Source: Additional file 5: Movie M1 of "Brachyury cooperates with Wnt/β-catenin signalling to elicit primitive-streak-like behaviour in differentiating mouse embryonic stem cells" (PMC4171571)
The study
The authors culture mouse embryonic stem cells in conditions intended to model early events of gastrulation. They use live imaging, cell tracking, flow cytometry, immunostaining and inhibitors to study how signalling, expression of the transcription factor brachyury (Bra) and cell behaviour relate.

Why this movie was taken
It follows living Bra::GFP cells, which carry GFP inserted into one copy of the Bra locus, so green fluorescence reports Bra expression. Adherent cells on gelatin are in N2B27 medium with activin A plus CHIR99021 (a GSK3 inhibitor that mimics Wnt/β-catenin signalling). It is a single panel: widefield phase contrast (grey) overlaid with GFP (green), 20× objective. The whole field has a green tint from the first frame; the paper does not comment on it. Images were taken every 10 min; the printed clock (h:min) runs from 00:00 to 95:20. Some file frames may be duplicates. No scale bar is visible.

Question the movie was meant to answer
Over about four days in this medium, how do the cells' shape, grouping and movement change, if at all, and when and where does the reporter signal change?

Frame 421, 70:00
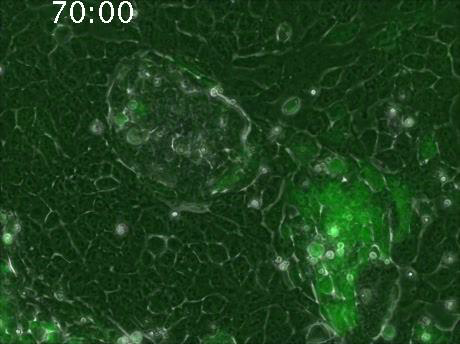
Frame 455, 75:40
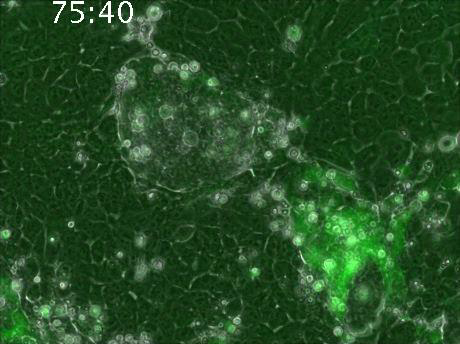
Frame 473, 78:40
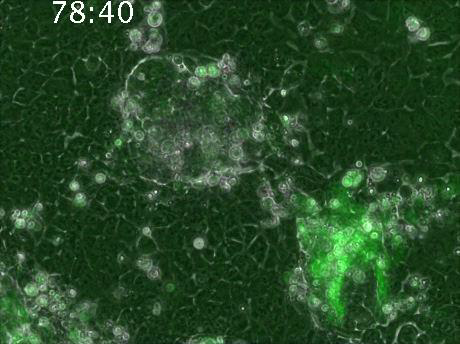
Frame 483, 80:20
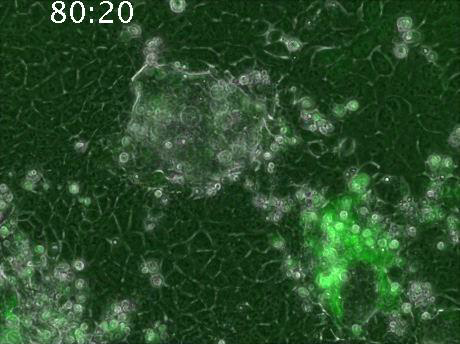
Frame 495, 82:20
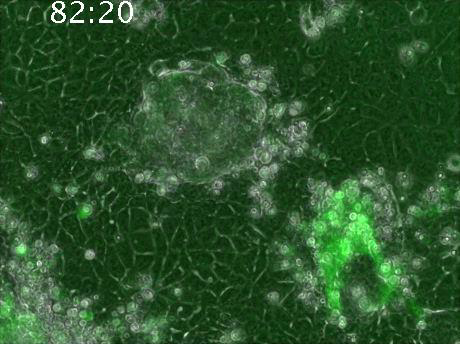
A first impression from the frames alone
A flat Bra::GFP patch and a negative island become one rounded, two-part body with a lasting reporter-rich side. Frames: positive cells lie mainly on one side of the island at 70:00, arch over it by about 73-76 h, form a crescent by 88-90 h, and share a smooth, near-circular outer edge with it from about 92:40. The brightest mass stays on the side facing the central layer, and the island interior stays mostly negative. Established knowledge: gastruloids in suspension polarise Bra, and E-cadherin islands can become wrapped by Bra cells. Inference: adherent cells in uniform medium may be sorting and rounding into a gastruloid-like polarised body. Differential adhesion, boundary tension or separate founder clones could each produce it. Only one such unit is fully in view.

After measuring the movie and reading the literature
One positive patch partly wraps a negative colony
In one place in one film of differentiating mouse stem cells, a patch of Brachyury-reporter cells shrinks against and partly around a small reporter-negative island, leaving a compact lump that is bright mainly on one side; why this happens was not tested.

What can be claimed is small: in one of one fully visible unit, in one film, a Brachyury-reporter patch contracts against and partly around a reporter-negative island. The tests that would give a cause (z-stacks, labelled founders, staining, perturbation, replicates) do not exist for this film, and the shared circular rim reported from 92:40 could not be measured through debris.

The sequence itself is clear. At 70:00 positive cells lie above and left of a dark island; they arch over it, send arms down both flanks, and by about 90 h form a crescent on its upper left. The patch shrinks from 8451 to 2387 pixels while the remaining area brightens. Wrapping is partial and recedes: strong sectors go from 10 to 17, then back to 13 of 24. One-sidedness is 0.65 at both ends, with a peak of 0.82 at 74 h.

The likeliest history is that two groups were already neighbours. A small, mostly negative colony enters the lower-right corner in the first hours, and a compact island is there at 27 h with green cells on its left. Several measurements weaken this. The early bias is not steady: it falls to 0.39 near 43 h, when green cells also lie to the right, and climbs from 0.56 to 0.82 between 67 and 74 h; early values are clipped by the frame edge. The island thins and fragments at about 60-66 h, so renewed sorting then is possible. The origin of the patch cells was not tracked. I put neighbours-then-contraction at about 60% and active sorting at about 20%.

Rounding alone does not need a bright side in the one other colony fully in view: the central colony domes with reporter near background. The bottom-left mass brightens while the patch's total falls, but is cut off.

The source paper states that tight balls of Nanog-, Oct4- and Sox2-positive cells persist with mesenchymal cells progressing around them. Figure 2C and S2C show negative mounds with Bra cells on one side, and a smaller island largely ringed. Figure 4A prints 72 h and 96 h stills of this event without comment. Suspension gastruloids show Bra cells around negative islands (PMC9033300), and adherent micropatterns show Bra cells excluded from dense domes (PMC6176930). What remains new is only the time course of one late, partial wrapping on a flat dish. Movie M2 ends too early to test it.

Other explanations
1. True sorting by adhesion or boundary tension, including re-sorting during 60-70 h (about 20%). For: the interface is sharp, arms follow the island edge, the island is indistinct at 60-66 h and re-emerges dense by about 67 h, and R rises from 0.56 (404) to 0.82 (445). Known in gastruloids and ES aggregates. Against: a fully mixed state is not seen. No test was possible.

2. Projection or survival (about 10%): positive cells over or under the island, or patch shrinkage through death, detachment or GFP loss. For: widefield, many floating round cells, summed GFP falls about 60%. Against: mean brightness of the remaining patch rises and the arms bend with the island; no z-data.

3. Gastruloid-like symmetry breaking within one uniform group (about 8%). For: uniform medium; Bra-rich side; R briefly rises. Against: a negative colony was visible separately from the first hours; R returns to 0.65; no elongation by 95 h; the authors state their aggregates had to be in suspension for shape changes.

4. Drift, focus or display (about 2%): does not account for arms and a crescent after background subtraction.

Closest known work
Nearest, opened: PMC4171571 (source). Same: this film, negative pluripotent balls with Bra cells around or on one side. Differs: fixed images or undescribed stills. Left as new: only the time course of the late contraction and partial wrapping of one unit.

PMC9033300 (opened, passages): gastruloids in Activin plus Chi; E-cadherin/Oct4 islands surrounded by T-Bra cells, segregating and flowing to a tip, with interfacial tension inferred. Differs: 3D suspension, one aggregate, quantified with markers.

PMC6176930 (opened, passages): adherent ES micropatterns; T cells excluded from high density and on one side in 40% of ellipses. Differs: imposed shape, 48 h, no late wrapping.

PMC4302915 (opened, passages): polarised aggregates; suspension required for shape changes. Differs: suspension, elongation.

PMC5702072 (opened, passages): non-adherent gastruloids localising T/Bra.

PMC7788919 (opened, passages): ES aggregates mixed for E-cadherin give enveloping shells. Differs: genetic mixtures, no Bra.

PMC3925315, PMC5537356, PMC13160121: search abstracts only, not opened.

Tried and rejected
- Spontaneous polarisation as the leading cause: disfavoured, not excluded, because a separate negative colony is visible from the first hours.
- Steadily inherited bias: not supported as such. R dips to 0.39 at 262 and rises again to 0.82 at 445; early values are clipped by the frame edge.
- Steadily growing asymmetry or enclosure: not seen; R returns to 0.65 and sector coverage falls from 17 to 13 of 24.
- Splice or repeats: no identical frames; 420/421 is a refocus.
- Drift: too small vertically, but about 20 px horizontally by the end, so sideways motion is not claimed.
- Circularity of the rim: not measurable; mask solidity uninformative.
- Central-colony angular bias: script failed on near-zero GFP; replaced by mean excess, -2.9 to -5.2. Its 95th percentile rose slightly to 8.6 and it looks faintly green late, so it is near background, not proved negative.
- Bottom-left mass: mean GFP rose from 19 to 45, opposite to the falling total of the wrapped patch; cut off, so not scored.
- Repeat in M2: too short.

